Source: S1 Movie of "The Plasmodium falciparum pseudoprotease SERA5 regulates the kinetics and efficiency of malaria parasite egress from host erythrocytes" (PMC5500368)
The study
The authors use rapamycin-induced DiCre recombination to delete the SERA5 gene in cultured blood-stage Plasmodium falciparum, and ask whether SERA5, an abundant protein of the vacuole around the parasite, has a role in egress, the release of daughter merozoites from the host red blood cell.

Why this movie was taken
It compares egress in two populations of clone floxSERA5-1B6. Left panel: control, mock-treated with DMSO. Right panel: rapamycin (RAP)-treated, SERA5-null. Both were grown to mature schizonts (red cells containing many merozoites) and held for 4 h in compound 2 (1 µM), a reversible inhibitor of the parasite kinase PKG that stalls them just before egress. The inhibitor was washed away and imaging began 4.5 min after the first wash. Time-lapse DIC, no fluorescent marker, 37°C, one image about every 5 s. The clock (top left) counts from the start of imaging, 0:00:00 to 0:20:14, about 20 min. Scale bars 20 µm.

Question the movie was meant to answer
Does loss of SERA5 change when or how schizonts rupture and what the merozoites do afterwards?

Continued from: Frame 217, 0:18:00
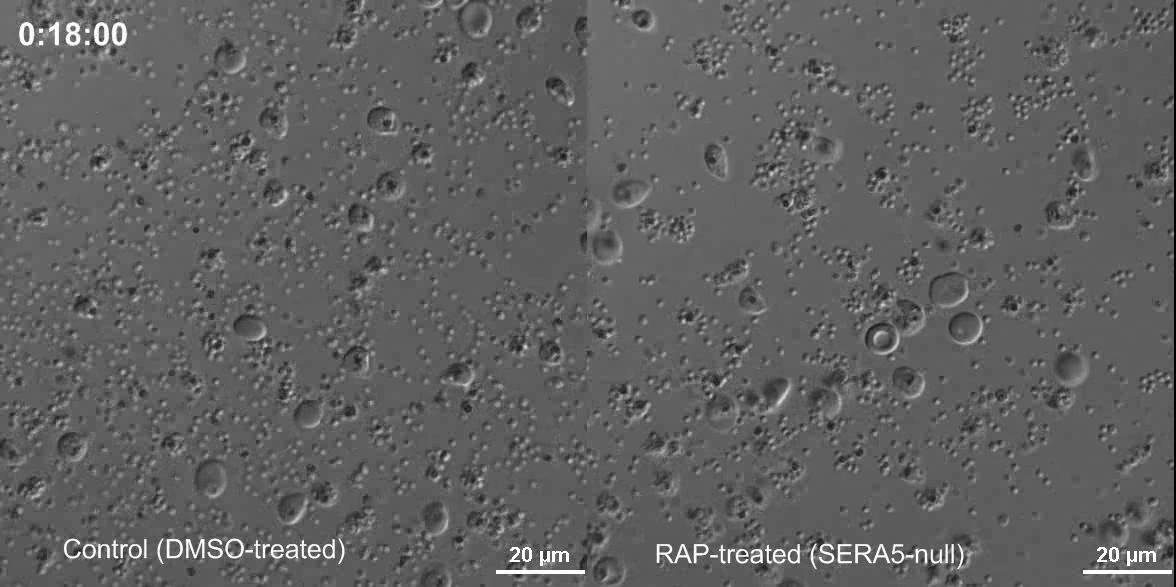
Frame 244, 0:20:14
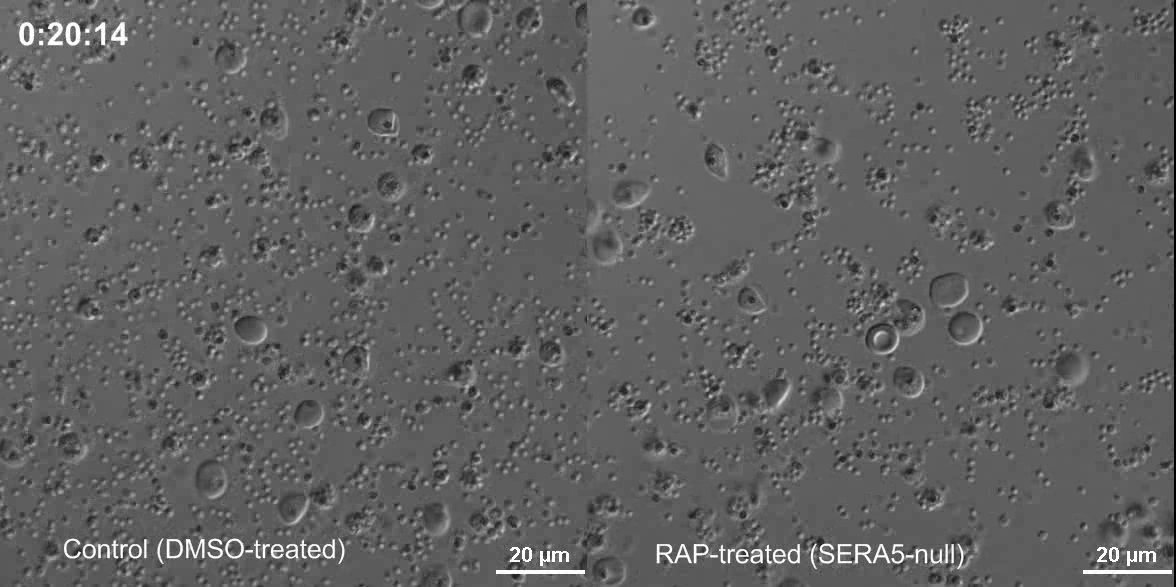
The control population is still finishing egress as the movie ends, with release and dispersal happening close together. The lower-left cluster, still bunched at 18:20, loosens by 18:45 and is largely gone by 19:09, and the late release beneath the smooth cell also thins to scattered merozoites. A compact schizont in the upper middle is still closed at 19:04, turns into a granular cluster by 19:14 and has scattered by 19:34, so even the last releases keep the fast control pattern. The long-bunched cluster beside the smooth cell ends somewhat looser, so it too may be released slowly. A few pigmented controls remain closed.

The SERA5-null population is almost static: old clusters persist, and a few pigmented cells stay unopened. With both fields now full of opened schizonts, the lasting difference is how completely merozoites separate. Taken together, SERA5 probably restrains the onset of egress and then aids efficient release, perhaps by coordinating membrane and skeleton breakdown. DIC cannot show that mechanism, and one field per condition cannot exclude staging differences in the timing. Smooth bystander cells remain intact, and I see no clear invasion.

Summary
Mature *P. falciparum* schizonts hold merozoites inside a vacuole within a red cell. From other work, PKG triggers SUB1 release, and proteolysis then breaks the vacuole and red cell membranes. Washing out compound 2 lifts the block.

At 0:00:00 most schizonts in both populations are closed, though the SERA5-null field already holds a few open clusters. Null schizonts open from about 0:10, peak over the next few minutes and are nearly exhausted by 8:29, with a few later stragglers. At 2:44 null clusters are widespread, while no control has clearly ruptured, although some control schizonts are rounding into rosettes. Controls first release merozoites at about 4:40 and continue, one schizont at a time, to about 19 min.

Opening takes seconds in both populations. Most control schizonts then burst, and their merozoites scatter within about 30 to 60 s, whereas many null merozoites stay bunched for minutes and are shed slowly. By a rough estimate, six control bursts reached about 75 µm² of new area within a minute, against about 50 µm² for nine null clusters after two. By 20:14 single merozoites fill the control field, while the null field still holds many clusters. Smooth, probably uninfected cells mostly stay intact.

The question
Losing SERA5 appears to change both timing and outcome without preventing rupture. Null schizonts open roughly 4 to 5 min before controls, as 2:44 shows best. Their merozoites disperse poorly, as seen from 5:30 to 8:29, when fresh control ruptures scatter beside persistent null clusters, and again at 12:49 and 20:14. The defect is partial: null clusters loosen, and some control clusters also stay bunched.

The movie answers the question clearly for this pair of fields but only partly in general. One field per condition cannot exclude staging or washing effects, and DIC does not show which membrane or protein is responsible. Rapamycin itself is an unlikely cause: in the paper's companion movies, rapamycin-treated parental parasites still scatter their merozoites, while an established SERA5-null clone forms clusters that persist.

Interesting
1. Touching schizonts often open minutes apart, and control egress spans about 15 min. Each cell probably runs its own timer, set by maturity or by its recovery from PKG inhibition. I am fairly confident of the asynchrony but not its cause. Calcium reporters and tightly staged schizonts would test it.

2. Two control schizonts stayed granular but closed for about a minute before bursting within 5 to 10 s, at about 5:30 and 6:19. Several null schizonts I could follow became ragged clusters within about 5 to 15 s of turning granular, without a burst. Vacuole breakdown probably precedes red cell rupture, and losing SERA5 may shorten or disturb that interval. Confidence in the two control steps is fair; confidence in the difference is low, from few cells. A fluorescent vacuole marker with a red cell membrane label would time both steps.

3. Null clusters release merozoites gradually, often around pigment. Slowly failing membrane or spectrin remnants could tether them, although adhesion is possible. I am confident of the slow release, not the tether. Electron microscopy, spectrin staining and gentle shear would help, and an invasion assay with added red cells would test the cost, since I saw no clear invasion here.

